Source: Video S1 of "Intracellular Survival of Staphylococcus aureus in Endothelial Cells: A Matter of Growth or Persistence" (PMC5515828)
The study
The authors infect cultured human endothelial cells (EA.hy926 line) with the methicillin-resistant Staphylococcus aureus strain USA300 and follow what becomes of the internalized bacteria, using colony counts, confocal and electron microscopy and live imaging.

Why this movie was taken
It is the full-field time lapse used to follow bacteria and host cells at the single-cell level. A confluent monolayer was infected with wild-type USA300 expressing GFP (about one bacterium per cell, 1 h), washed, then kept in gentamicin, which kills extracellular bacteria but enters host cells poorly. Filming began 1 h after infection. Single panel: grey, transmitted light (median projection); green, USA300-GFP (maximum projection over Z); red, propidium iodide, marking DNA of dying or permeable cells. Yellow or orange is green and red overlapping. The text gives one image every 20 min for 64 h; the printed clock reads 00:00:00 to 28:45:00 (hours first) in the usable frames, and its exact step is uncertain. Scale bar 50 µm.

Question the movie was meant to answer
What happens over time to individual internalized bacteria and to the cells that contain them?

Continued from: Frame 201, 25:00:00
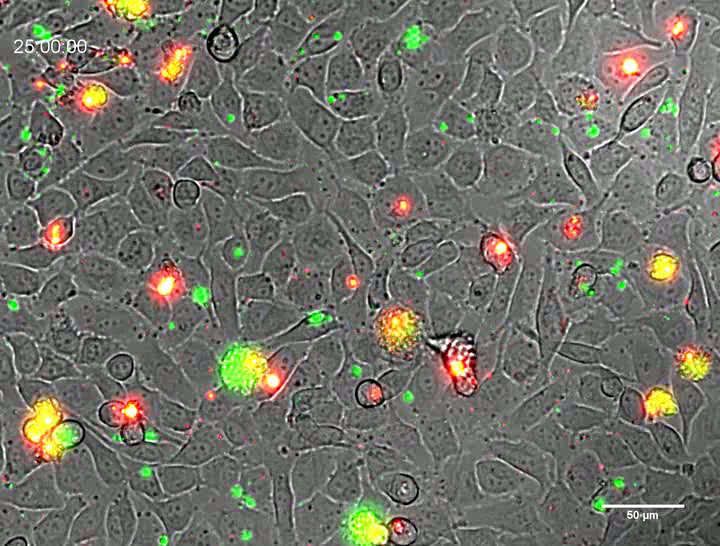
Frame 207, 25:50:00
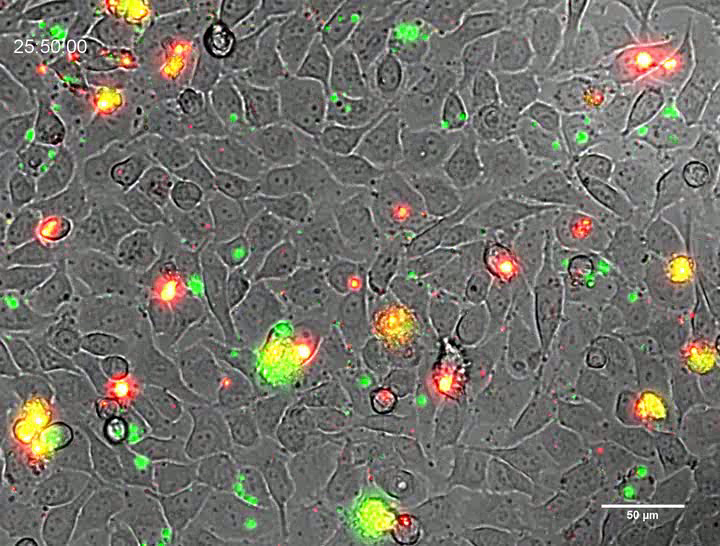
The migrating cell that carries a quiet *S. aureus* cluster probably retracts or rounds against the second reactivated host. It is still elongated at 25:25, but by 25:50 its long outline is gone and a similar GFP cluster sits in a rounded compartment on the mass. Early death, rounding for mitosis or simple crowding could explain this, as could a lobe of the loaded host. Meanwhile the mass and attached corpse shift about 20 µm toward the carrier's side, probably dragged by living neighbours. Propidium iodide overlap reaches further into the mass; the corpse is also closer, so added glow is likelier than a new leak in a host that already showed core staining.

The newly permeable lower-left host stays brightly stained, confirming lasting membrane failure. Below it, a body with GFP becomes round and highly refractile yet excludes dye, perhaps a detaching bleb or another dying cell.

At the upper right, two corpses are drawn together across a cell border, consistent with transport by moving neighbours. Most other small bacterial clusters do not grow.

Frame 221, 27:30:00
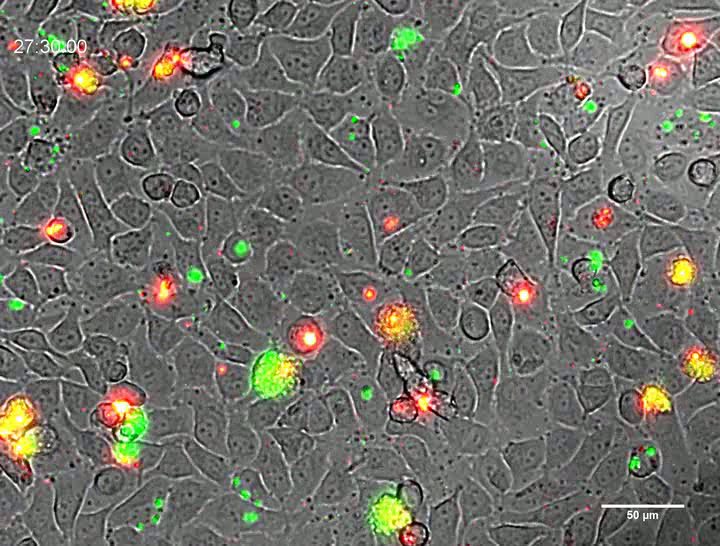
The second reactivated host's own leakage is now easier to see. As the neighbouring corpse pulls away, leaving a clear gap at 26:40, a propidium iodide patch stays in the near half of its *S. aureus* mass and persists through 27:30 with the corpse about 25 µm off. Glow cannot easily explain this, so the membrane has probably failed, while the far side stays mostly GFP-only. The GFP-positive lobe on this mass merges into its outline, favouring part of the loaded host over the retracted carrier.

At the lower left, GFP outlines more of the round body beside the permeable corpse, and a quiet cluster below is drawn against it. Together they expand from about 15 to 23 µm and their signal nearly triples, which favours bacterial growth over regrouping alone; the new dye-positive edge suggests damage nearby. In contrast, the cluster beside the bright corpse at the left has shrunk from about 12 to 10 µm in a dye-free cell, consistent with containment or breakdown after earlier growth.

Two lightly loaded hosts change shape while excluding dye: one at the lower right contracts by 27:30, and the one at the upper left still blebs. At the upper right, the converged corpses separate again.

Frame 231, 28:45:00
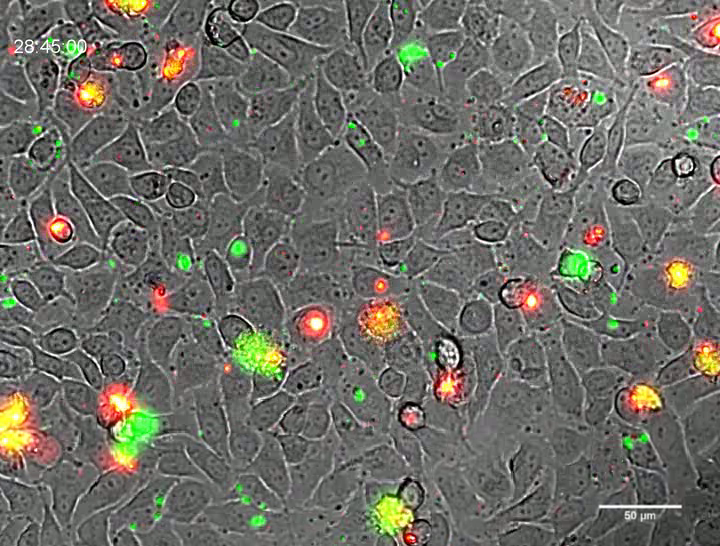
Intracellular *S. aureus* are probably still starting to grow after more than 28 hours. At the right, a flat cell holds the dark-rimmed remnant of the split loaded corpse with GFP spots around it. Beside that remnant GFP expands from 27:55 to a mass approaching 20 µm by 28:45, pushing the remnant aside, while the host excludes propidium iodide and begins to contract. Spreading brightness favours replication over regrouping. Bacteria that survived in an engulfed corpse may have seeded this cell, but its own earlier load could also have reactivated.

At the lower left, GFP fills the body beside the permeable corpse and reaches about 27 µm, continuing its growth. The rounded carrier beside the far-left dead cluster becomes diffusely dye-positive by 28:20, suggesting membrane failure or released DNA without a large mass.

The second reactivated host turns ragged, and an off-centre dye patch persists in it with the corpse about 40 µm away, so its leakage is real but uneven. In a flat cell above it, the slow cluster has reached about 12 µm with no dye entry, a gradual growth unlike the rapid filling elsewhere.

Two lightly loaded hosts survive their shape changes: the lower-right one is flat again and the upper-left one smooth, both dye-free. Most quiet reservoirs remain small within surviving endothelium.

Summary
*S. aureus* inside endothelial cells follows two main courses: rapid replication that destroys the host, or quiet carriage, with slower growth in between. In other work, staphylococci are engulfed into vacuoles; in epithelial cells cytosolic growth follows vacuolar escape (PMC8443034), whereas in primary endothelium USA300-lineage bacteria can multiply inside LAMP-1 compartments (PMC7714425). No vacuole marker tests this here. By 02:55 a few hosts filled with GFP-positive bacteria while most spots stayed small or faded. Filled hosts rounded or blebbed, then admitted propidium iodide between about 03:45 and 06:15; the central host leaked some time from 04:35 to 07:55. Masses stopped expanding close to dye entry, probably through gentamicin. From 08:20 to 14:10 the monolayer persisted, moving corpses and quiet bacteria without evident spread. Reactivation began around 14:35: a lower-centre host filled and rounded by 16:15 and stained by 17:55. A second filled from about 17:05 to 18:45, rounded by 19:35 and probably leaked from 20:00-20:25. Later growth appeared at the lower left (25:50-28:45) and in a right-hand cell holding a loaded remnant (27:55-28:45). Meanwhile many cells remained flat and dye-free, and some uninfected-looking cells divided.

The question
The movie answers partly. Individual clusters can replicate early (00:00-05:00), replicate after many quiet hours (14:35-16:15, 17:05-18:45), grow slowly without killing the cell (22:30-28:45), grow and then shrink (14:35-28:45), stay small, or disappear. Filled hosts commonly round before propidium iodide enters (03:20-06:15, 16:15-17:55, 19:35-20:25), so bacterial growth is closely linked to host death, though the delay varies. Most quietly loaded hosts survive, but a few die without a large mass (blebbing at 04:10 and staining at 25:00; another staining at 28:20). GFP loss cannot separate killing from dilution, dispersal or focus change; projections and corpse glow blur location and leakage; and usable frames stop at 28:45, well short of 64 h.

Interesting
1. A loaded corpse may seed a new host. A piece splits off by 17:30, is carried into a flat cell's outline, loses most GFP by 22:30, and bacteria then expand beside it (27:55-28:45). Confidence is low to moderate, because that cell may have carried its own bacteria. Mosaic-labelled host cells imaged in 3D, with engulfment blocked in a control, would test it.

2. Reactivation is asynchronous among neighbouring hosts, with growth starting roughly 14, 17 and 26-28 hours into filming. A rare, cell-autonomous switch, perhaps vacuolar escape, could explain this. I am fairly confident in the late growth, but not its trigger. A cytosolic-escape reporter with LAMP1 imaging, and *agr* or toxin mutants, would test it.

3. Growth need not end in host death. One left-hand cluster brightens about fourfold between 14:35 and 18:45, holds at 12-13 µm until about 25:00, then loses about a third of its signal while its host stays dye-free. Containment, killing or dispersal could each explain the decline; confidence is moderate that growth truly stopped. A bacterial viability and growth-dilution reporter with LAMP1 and LC3 imaging would separate them.

